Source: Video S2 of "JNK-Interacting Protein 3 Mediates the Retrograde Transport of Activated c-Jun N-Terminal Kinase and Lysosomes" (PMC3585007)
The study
The authors image fluorescently tagged cargos in the long sensory axons of the posterior lateral line (pLL) nerve of intact, living zebrafish, and compare wild type with a jip3 mutant to test what the protein Jip3 does in axonal transport.

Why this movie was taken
It is the wild-type example for a general vesicle cargo. A 5 days post-fertilization larva, mounted in agarose with tricaine anaesthetic, expresses ssNPY-mCherry, a marker of Golgi-derived vesicles, mosaically from a neuron-specific neurod promoter. Single-channel confocal view, shown as white signal on black; one panel with a stretch of pLL nerve containing 3 labelled axons, according to the caption. Head to the left, dorsal up, so the cell bodies lie towards the left and the axon terminals towards the right. The clock printed at upper left is in seconds, from 0 to 60.75 s. The methods give 3–5 frames per second for such recordings. Scale bar 10 µm.

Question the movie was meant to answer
Do the ssNPY-mCherry-labelled particles move along wild-type pLL axons, and if so in which directions and how often?

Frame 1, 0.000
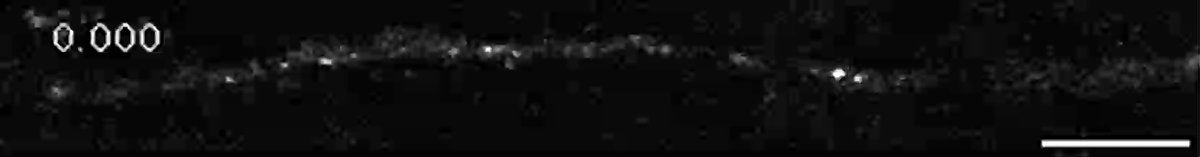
The pLL nerve carries long sensory axons from a ganglion behind the ear to the hair-cell organs (neuromasts) along the trunk and tail. These axons make little of their own secretory cargo, so the cell body must supply it. In ssNPY-mCherry, a neuropeptide Y signal sequence sends mCherry into the secretory pathway, so it marks vesicles budded from the Golgi. Axonal microtubules generally point their plus ends toward the terminal: kinesins carry vesicles outward, dynein carries them back, and a vesicle can carry both motors and pause or reverse. Jip3 is an adaptor able to bind kinesin-1 and dynein components. This wild-type recording sets the baseline for asking whether losing Jip3 disrupts vesicle traffic generally or only that of particular cargos.

At time zero the axons already hold cargo along much of this stretch: discrete puncta stud a faint, continuous signal, with several in the proximal half and a bright pair farther toward the terminals. The brightest puncta may be clusters or heavily loaded carriers, since single vesicles are smaller than the resolution limit. The three axons run too close together to separate, so no punctum can be assigned to one axon. Nor can one frame distinguish moving from parked vesicles; the pair is a good landmark for testing that.

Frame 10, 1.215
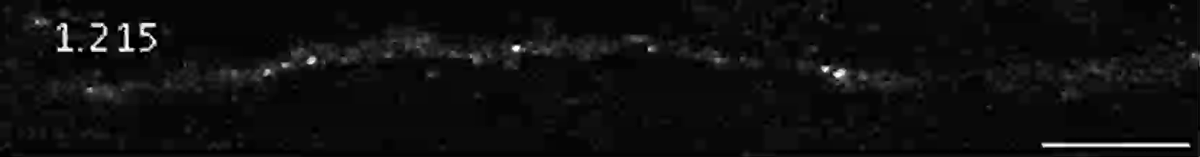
The axons are moving secretory vesicles in both directions at once. Three ssNPY-mCherry puncta, two near the cell-body end and the bright one nearer mid-stretch, each advance steadily about 2 µm toward the terminals, or roughly 1.5–2 µm/s. Between them, another bright punctum travels about 1 µm back toward the cell bodies, while one close beside it stays parked. Opposite movements and a still punctum in the same second rule out drift of the larva, and such steady, directed runs do not fit diffusion. Kinesins probably drive the outward runs; in other neurons, kinesin-3 often carries neuropeptide vesicles. Dynein is the likely motor for the return, which may recycle unreleased cargo.

The distal pair is no fixed landmark: both puncta run about 1 µm toward the cell bodies, close together but still distinct, and the trailing one is now the brighter. One second cannot reveal how often carriers pause or reverse.

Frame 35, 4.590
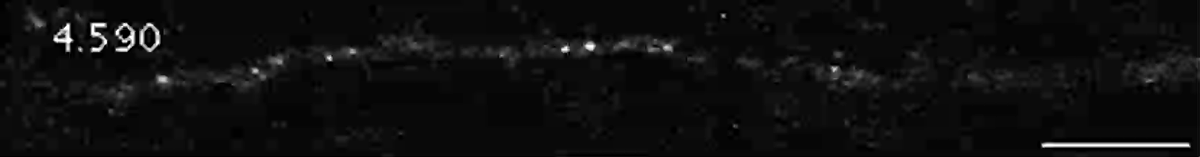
The axons keep vesicle traffic going both ways, with carriers changing pace as they run. The bright mid-stretch ssNPY-mCherry punctum advances about 5 µm toward the terminals, slowing to roughly 1 µm/s midway before returning to nearly 2. A fainter follower gains on it, slows over nearly the same stretch, then trails it by a steady 1.6 µm or so. A shared local obstacle or momentary loss of engaged motors could explain this, though the two may lie in different axons. Another punctum near the cell-body end heads outward at about 1.5 µm/s, renewing the supply.

Return cargo is as varied: a punctum ahead of the outward pair backs toward the cell bodies at a little under 1 µm/s, while fainter ones nearer the cell bodies return at 2 µm/s or more, probably all dynein-driven. Closer to the cell bodies, oppositely directed puncta overlap and pass. The distal pair runs on toward the cell bodies, and both puncta fade at nearly the same place by about 4 s. Loss of focus where the nerve dims is likelier there than release.

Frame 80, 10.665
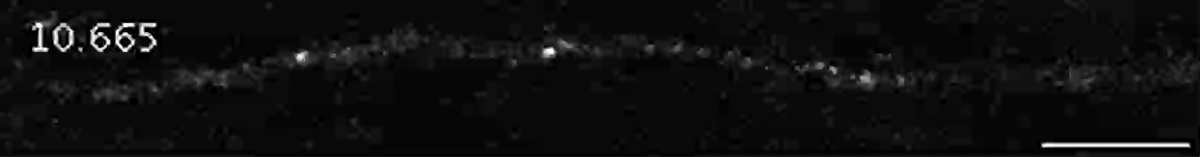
The axons send carriers outward and back at similar speeds, and crowded meetings end with carriers passing. Near the cell-body end, one ssNPY-mCherry punctum covers about 9 µm toward the terminals: it slows to roughly 0.4 µm/s from about 5 to 6.4 s, then runs at nearly 2 µm/s, crossing two return carriers without stopping. Motors briefly losing their grip, or a short tug-of-war with opposing dynein, could explain the slow spell. One of those return carriers had just turned twice: from about 4.5 to 5.5 s it moves some 0.8 µm outward, then heads back at about 1.7 µm/s. A vesicle holding both kinesin and dynein could do this.

In mid-stretch, the outward bright punctum and its follower meet a return carrier near 6.6 s and their signals merge. A bright punctum then leaves toward the cell bodies at nearly 2 µm/s before slowing, with a dimmer one behind, while two faint outward puncta emerge on the terminal side and run on. The carriers therefore most likely passed; their brightness changes fit a nerve that goes out of focus farther out. Farther out still, another punctum returns at about 1.6 µm/s and crosses an outward one near 10 s.

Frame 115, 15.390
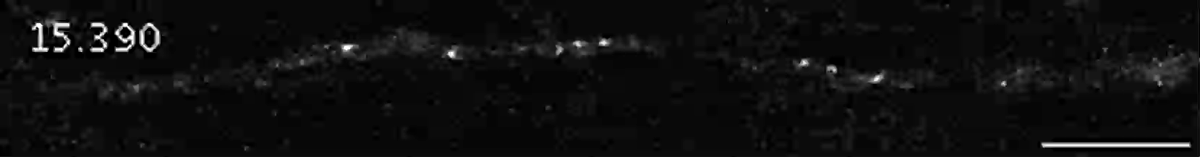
The axons keep cargo moving both ways, but each carrier changes speed repeatedly, and here the return carriers outpace the main outward one. Near the cell-body end, the ssNPY-mCherry punctum that had been running outward at nearly 2 µm/s slows to about 0.7, covering only some 3 µm without stopping or reversing. Fewer engaged kinesins, opposing dynein or a local obstacle could each explain this.

The bright mid-stretch punctum heads back toward the cell bodies, creeping at first, peaking near 2 µm/s, then easing to about 1.2. It never turns outward, so its slowing was not a prelude to reversal. Farther out, another return carrier runs at about 1.6 µm/s until near 13 s, then slows and dims, and later puncta follow the same way. Between them, two puncta also move back more slowly, probably dynein-driven, while a faint one seems to head outward toward them. Unequal paces at the same moment suggest control acting on individual carriers rather than a nerve-wide change.

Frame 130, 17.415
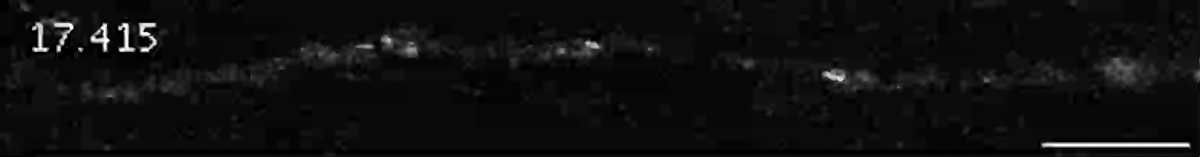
The axons now hold some carriers still while others run past them. In mid-stretch, two ssNPY-mCherry puncta that had been creeping toward the cell bodies barely move for over a second. The more proximal then backs up slightly, and at the end one also appears nearer the cell bodies than the distal paused punctum had been, so backward movement probably resumes. Such pauses fit motors detached or balanced against each other.

Near the cell-body end, the outward punctum speeds up again to about 1.7 µm/s, then slows as the bright return carrier approaches at a steady 1.4. Farther out, an outward punctum and a faster return one converge on a nearly still third by 16.7 s; the cluster then lingers. A local obstacle or chance overlap between axons could explain this, and fusion cannot be inferred. Toward the terminals, a diffuse patch shifts about 3 µm back at 1.4 µm/s, probably a bright return carrier or group out of focus.

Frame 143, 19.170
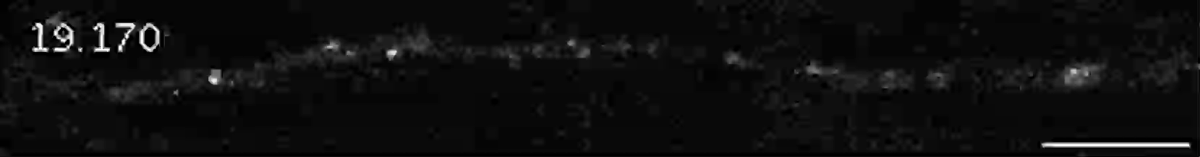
The axons resolve two crowded encounters here, and both look like carriers passing rather than fusing. Near the cell-body end, the outward and return ssNPY-mCherry puncta overlap for about a second. A sharp punctum then leaves toward the cell bodies while a fainter signal continues outward on a slightly more dorsal track, so passing in separate axons or on separate microtubules is likely, though reversal isn't excluded. The return punctum's stall during the overlap could be a brief motor tug-of-war. Farther out, faint puncta leave the lingering cluster outward at about 1.6 µm/s, as expected if outward carriers ran through it. The rest of the cluster creeps, then from about 18.5 s runs toward the cell bodies, its leading edge moving about 1 µm in half a second.

Supply continues behind them, as another punctum heads outward at about 1.8 µm/s. In mid-stretch, one carrier returns at a similar speed while its neighbour barely moves. The diffuse distal patch returns at nearly 2 µm/s and finally shows two bright spots, which supports a group of carriers coming into focus.

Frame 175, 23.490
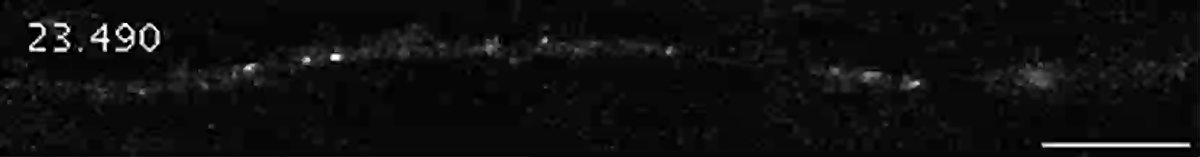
The axons keep most carriers moving but repeatedly brake them, and traffic from both directions is now closing in near the cell-body end. The outward ssNPY-mCherry punctum there holds about 1.8 µm/s, meets a faint return carrier near 22 s, slows, then barely moves for almost a second. A spot appears on the cell-body side after that meeting, so the two probably passed. The bright return punctum stops at about 20.6 s and steps about half a micron back outward by 21.1 s, then resumes its return at about 1 µm/s. A short pull by kinesin against dynein would give such a back-step. It ends only 2 µm from the stalled carrier, while another carrier follows outward.

In mid-stretch, one punctum stays parked for about two seconds, returns about 2 µm at roughly 2 µm/s, then slows to a halt. This start-stop behaviour suggests that parked vesicles keep motors ready to re-engage, probably dynein here.

Farther out, a return carrier accelerates to about 1.4 µm/s. The diffuse distal patch slows below 0.5 µm/s before shifting again; its two spots blur away, so coming into focus was at most temporary.

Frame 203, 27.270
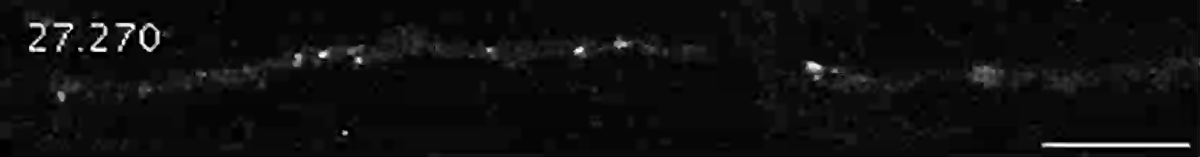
The axons restart stalled carriers and let them pass parked ones, so a stop does not block traffic. Near the cell-body end, the stalled outward ssNPY-mCherry punctum waits until about 25.4 s beside the bright return carrier, which is itself nearly parked. Their signals merge at 26 s with a faster return punctum. Puncta soon reappear on both sides, one apparently heading outward at nearly 2 µm/s, so passing is likelier than fusion, though identities blur.

In mid-stretch, one carrier runs outward about 6 µm at a steady 1.6 µm/s, crossing a return carrier near 24.7 s. A punctum on the cell-body side, probably that return carrier, then sits almost still for two seconds. Another returns at about 0.9 µm/s.

Farther out, two return puncta and the diffuse patch all speed up around 25 s, the trailing punctum reaching over 2 µm/s and catching its leader. Shared local conditions or coincidence could explain this; the contrasting behaviour elsewhere argues against nerve-wide control or drift.

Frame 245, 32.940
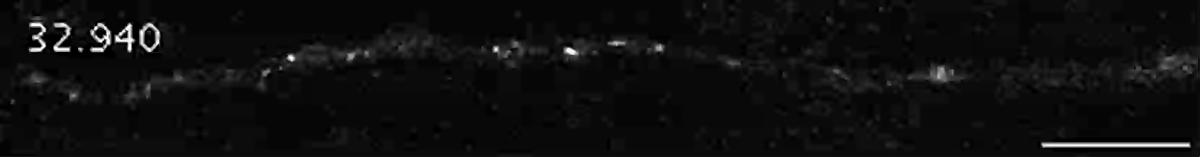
The axons now park several carriers while others keep running both ways. Near the cell-body end, a return ssNPY-mCherry punctum slows from about 1.3 µm/s and, from about 29 s, sits almost still for nearly four seconds. In mid-stretch, a return carrier probably meets a faster outward one near 28.2 s, continues back at about 1 µm/s, then parks from about 31 s. Another stays parked close behind it for about three seconds. Detached or balanced motors, or anchoring to the cytoskeleton, could hold them.

The outward carrier from that meeting runs on about 4 µm, halts near 31 s, and about a second later a similar punctum runs back from the same spot at about 2 µm/s. This is probably a reversal, with dynein taking over from kinesin, though an exchange with a carrier hidden in the dim stretch beyond remains possible.

Traffic passes the parked carriers: near the cell bodies, an outward punctum probably speeds up from about 1 to 2 µm/s, and farther on opposing puncta seem to meet at 30 s.

The distal patch slows to 0.2–0.3 µm/s for about three seconds, then accelerates towards 1 µm/s as two spots reappear, supporting a travelling group. Proximal to it, the bright return punctum dims after 28 s, probably out of focus.

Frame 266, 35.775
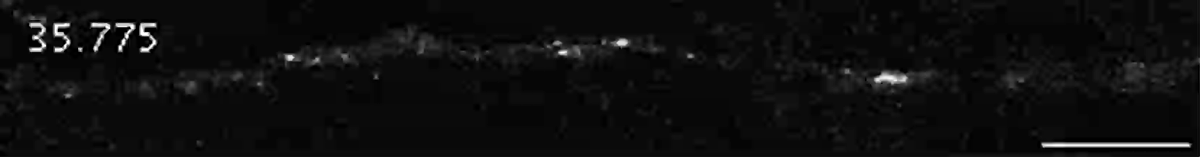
The axons move a large return load steadily toward the cell bodies while other carriers stay parked nearby. The distal patch covers about 3.4 µm, at under 1 µm/s until about 34 s, then around 1.4. As it goes, it sharpens into a bright ssNPY-mCherry streak about 2 µm long, far longer than motion blur could make it. Its spots keep together, fitting a group of vesicles travelling in convoy or one elongated carrier, probably dynein-driven. The brightening probably reflects a return to focus rather than added cargo.

In mid-stretch, a return carrier runs at over 2 µm/s into a punctum parked there since about 30 s and merges with it near 34 s. One bright punctum then barely moves for 1.5 s, so the runner probably stopped there; fusion cannot be inferred. The neighbouring parked carrier holds until about 35.4 s, then perhaps shifts back as a faint outward punctum reaches it. Near the cell-body end, the carrier parked since about 29 s still holds, the longest stop yet by a bright carrier, as another approaches at about 1 µm/s.

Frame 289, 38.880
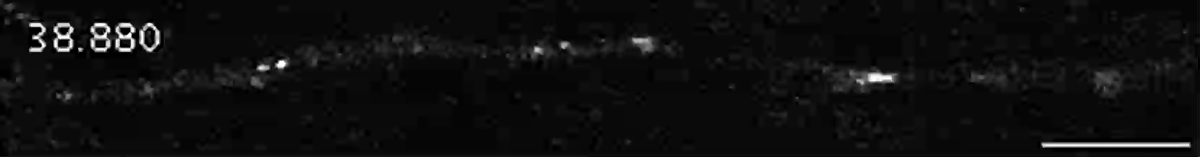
The axons now park their largest return load while traffic beside it keeps running. The bright ssNPY-mCherry streak stops by about 36 s and barely moves for more than two and a half seconds. It stays about 2 µm long while stopped, so its length is real, fitting clustered vesicles or one elongated carrier. An outward punctum speeds from about 1 to nearly 2 µm/s and reaches the streak at the end, just as the streak begins to shift; whether it passes is unresolved.

Near the cell-body end, an outward carrier covers about 6 µm at a steady 1.9 µm/s. It meets a nearly stalled return punctum near 38.3 s and apparently continues without slowing, on a slightly different track, so passing is likely. The return punctum, probably the long-parked one, had been creeping back before that and soon shifts again.

In mid-stretch, a return punctum leaves the merged pair at about 2 µm/s while signal remains behind, weakening the case for fusion. It probably crosses an outward carrier near 37.3 s.

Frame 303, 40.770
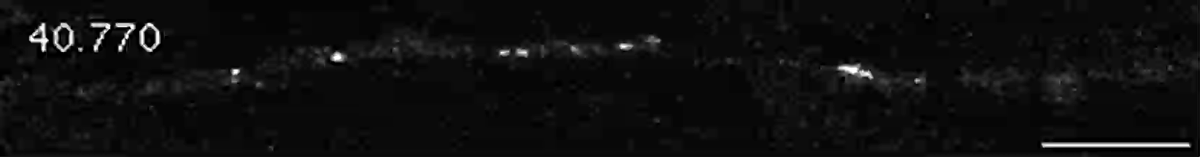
The axons resolve three encounters here, mostly by carriers passing. The outward ssNPY-mCherry punctum that reached the large return streak seems to leave its terminal side near 39.8 s at about 2 µm/s, a pace that fits an uninterrupted crossing on a slightly more ventral track. A fragment splitting off and reversing cannot be excluded. The streak restarts, then creeps back at about 0.4 µm/s, still 2 µm long and intact, which again suggests a linked convoy or one elongated carrier.

In mid-stretch, a return carrier overtakes a slow one: their signals merge near 40 s, then two puncta separate, and the leader keeps just over 2 µm/s throughout. This argues against fusion and shows that dynein-type transport can bypass a loitering vesicle going the same way.

Near the cell-body end, the outward carrier continues at about 2 µm/s while the formerly parked return punctum backs away at about 1. Toward the terminals, another diffuse load returns at 1.6 µm/s, probably out of focus.

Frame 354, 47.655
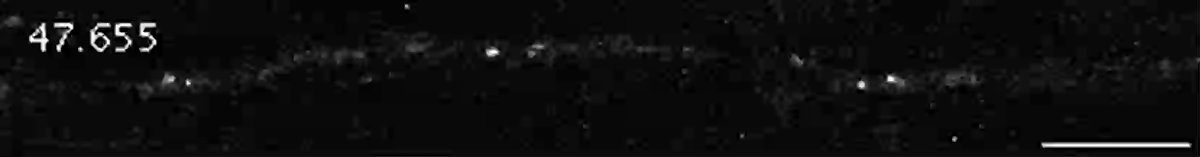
The axons bring the large return load back into motion, then it is lost from view where earlier return cargo faded. The ssNPY-mCherry streak runs toward the cell bodies at about 1 and then 1.4 µm/s, still 2 µm long at 43 s. By 44.3 s only a dim blob remains at its leading position, probably because the load is leaving focus. Meanwhile a bright punctum leaves the streak's terminal end at about 43.7 s and heads outward at nearly 2 µm/s, almost stalls from 44.4 to 45.9 s, then runs on at about 1.7. It could be an outward carrier that passed along the streak, or a piece that split off and reversed; the overlap hides which. Near 46.8 s it crosses a return carrier on a slightly more ventral track, and the two separate cleanly.

In mid-stretch, an outward carrier slows to about 1 µm/s, then from about 44.3 s holds roughly 2 until it reaches a loitering punctum. Meanwhile a return carrier beyond it quickens from 0.5 to about 1 µm/s. Near the cell-body end, the return punctum accelerates from 1.3 to over 2 µm/s, then is lost among faint, slow puncta. Such independent pace changes again fit motor control on each carrier.

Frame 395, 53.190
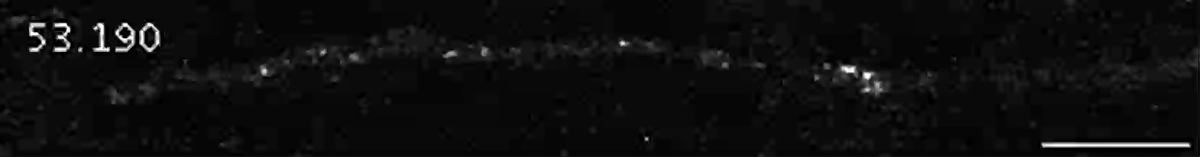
The axons now gather several return loads in the distal half while outward supply runs on. A diffuse ssNPY-mCherry patch heading toward the cell bodies sharpens into a streak just over 1 µm long. It runs at about 2 µm/s until about 51 s, slows, then barely moves in the last second. A bright punctum behind it closes the gap at about 1.5 µm/s, drawing level with a slower, more ventral one. A local obstacle or separate dynein slowdowns could explain this bunching; contact cannot be inferred. The bright outward carrier advances at about 1.6 µm/s until about 49 s, when it meets the incoming patch and its signal is lost there. It may have passed on out of focus, and its light may add to the sharpening.

In mid-stretch, an outward carrier slows near 49 s around a returning one, then regains 1.5–2 µm/s. That return carrier decays from about 1 to below 0.4 µm/s. Near the cell-body end, another outward punctum stalls from about 49 to 50 s, then reaches 1.5–2 µm/s, probably as kinesins re-engage or opposing dynein lets go.

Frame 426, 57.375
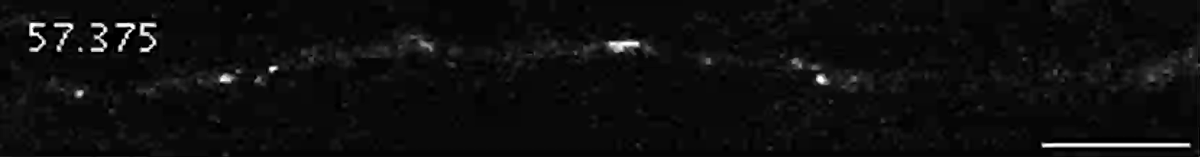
The axons break up part of the distal jam and send fresh cargo outward. The stalled ssNPY-mCherry streak creeps until about 54.5 s, then returns at 1.2–1.4 µm/s and dims where earlier loads faded, probably leaving focus. The bright punctum behind it merges with its tail, perhaps joining it. A more ventral carrier falls from about 1.7 µm/s to a halt by 56.7 s, so this stop is individual.

Proximal to that dim stretch, a diffuse return load runs at 1–1.7 µm/s and sharpens into a streak 2 µm long. It may be the large load lost near 44 s, which would favour focus loss over breakup, but identity is unproven. In mid-stretch, a trailing return carrier speeds up from 0.3 to 1.5 µm/s and nearly catches its slower leader.

Near the cell-body end, the outward carrier that had been running at 1.5–2 µm/s stops abruptly at about 53.7 s and then stays parked, perhaps because its kinesins detached or it became tethered. Behind it, two more outward carriers run at about 1.6–2 µm/s, one newly appearing. A 2 µm/s return carrier apparently passes the parked one, then stalls just beyond.

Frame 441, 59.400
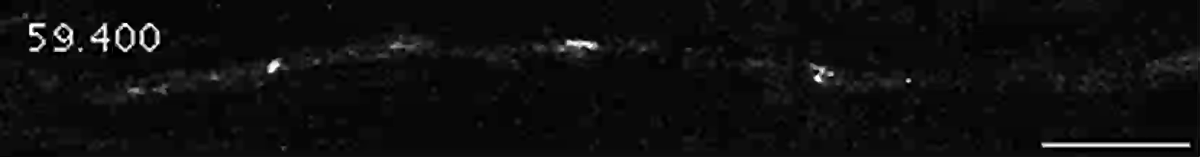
The axons keep the large return load together as it runs, eases and picks up again. The ssNPY-mCherry streak covers nearly 3 µm toward the cell bodies, mostly at 1.2–1.6 µm/s, with a brief slowing near 58.2 s. It stays about 2 µm long even though its internal brightness shifts. This again favours a linked convoy or one elongated carrier, probably with several dyneins sharing the load.

Near the cell-body end, the stalled return carrier probably restarts, meets an outward one near 58 s and passes it as a faint spot. The outward carrier holds about 1.6 µm/s, then overlaps a parked punctum at the end; the outcome is unresolved. The carrier following it speeds up from about 0.8 to 2 µm/s.

In mid-stretch, the two return carriers blur together, and the merged signal keeps moving toward the cell bodies at about 1 µm/s with one short slowing near 58.3 s, so the sprinting carrier eased without stopping. Farther out, the ventral carrier halted since 56.7 s still holds, while faint puncta seem to converge on it from both sides, too crowded to assign.

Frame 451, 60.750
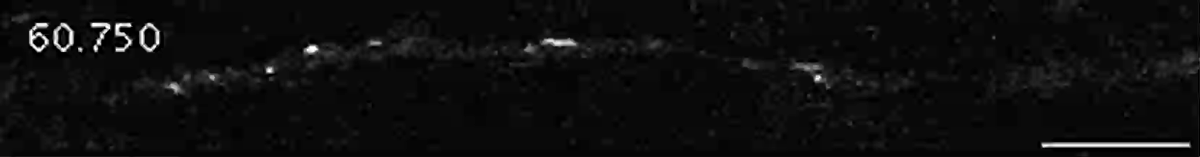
The axons end the minute still moving secretory cargo both ways, with parked carriers no barrier to traffic. Near the cell-body end, the bright outward ssNPY-mCherry punctum separates from the parked one and keeps about 1.9 µm/s, while the parked one stays put. This resolves the overlap as passing. The parked carrier has now held for seven seconds. The carrier behind also holds about 2 µm/s, probably kinesin-driven.

The large return load stays about 2 µm long but slows to roughly 1.1 µm/s. A faint spot pulls ahead at about 1.6, either a vesicle leaving the convoy or a separate carrier. In mid-stretch, one return punctum leaves the blurred pair at about 0.9 µm/s.

Farther out, the ventral carrier has held for four seconds, while a more dorsal signal stretches about 1 µm past it toward the cell bodies, probably in another axon or on another microtubule.

Wild-type traffic is therefore frequent and bidirectional, usually at 1–2 µm/s with individual pauses: any one level of the nerve is crossed roughly 6–12 times outward and 6–9 times back in the minute, counting only visible carriers in all three axons. Jip3's role needs the mutant.

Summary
Lateral line sensory axons depend on their cell bodies for secretory cargo, so Golgi-derived vesicles must travel along microtubules, probably outward by kinesin and back by dynein. At 0 s the axons already held many ssNPY-mCherry puncta. By 1.2 s some were moving toward the terminals and others toward the cell bodies, and two-way traffic continued through 60.75 s. Runs were usually 1–2 µm/s, but individual carriers slowed, parked and restarted. Near the cell-body end, a return carrier sat almost still from about 29 to 36 s, and an outward one stopped near 53.7 s and stayed to the end. Neighbours kept moving, so these stops were local rather than nerve-wide. Most encounters that could be followed fit passing (near 7, 38, 40, 47 and 60 s), and none demonstrated fusion. A few carriers turned or stepped back (near 4.5, 21 and probably 31 s). A streak-like return load about 2 µm long sharpened by 35.8 s, paused from about 36 to 39 s, then ran on until lost near 44 s. A similar one crossed mid-stretch at the end. Overall, supply and return stayed active without visible net accumulation.

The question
Yes: ssNPY-mCherry particles move along wild-type axons in both directions. The frames from 0 to 1.215 s already show opposing movements, which excludes drift. Clear outward runs include the mid-stretch punctum at 1.2–4.6 s and the proximal carriers at 57–60.75 s; clear return runs include the mid-stretch punctum at 10.7–15.4 s and the large streak at 57–60.75 s. How often: any one level of the nerve is crossed roughly 6–12 times outward and 6–9 times back in the minute, across three axons. These are minimum counts, because crowding and focus loss hide faint carriers, and they do not establish an excess of either direction. Several larvae would be needed for rates per axon. One wild-type movie cannot show what Jip3 does. In fly motor neurons, loss of its homologue Syd impedes the return of neuropeptide vesicles [PMC12772503], so return traffic is a useful readout to compare in the mutant.

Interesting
1. Some return cargo travels as a streak about 2 µm long that keeps its length while running and while stopped (about 35–43 s and 57–60.75 s). It could be a vesicle convoy or one elongated carrier, such as a tubule. The length is fairly certain, the nature is not. Super-resolution imaging, correlative electron microscopy or an endolysosomal co-label could decide.

2. Parked carriers usually restart in their earlier direction, but reversals occur. One proximal return carrier moved about 0.8 µm outward at 4.5–5.5 s before heading back, another stepped back half a micron near 21 s, and a mid-stretch outward carrier probably turned round at 31–32 s. This fits vesicles that carry both motors. The short turns are well supported; the longer one could be an exchange of carriers. Single-axon labelling with faster imaging, plus acute dynein or kinesin inhibition, would test it.

3. Carriers sometimes slow or bunch at nearly the same place (about 2–4 s mid-stretch, 50–54 s distally). Near the cell-body end, a return carrier almost stalled near 38 s within a fraction of a micron of where the outward one parked from 53.7 s. Microtubule ends, organelles or narrow axon segments could cause this, but chance is plausible, so confidence is low. Mapping pause sites over longer recordings with microtubule and mitochondrial markers would show whether they recur.

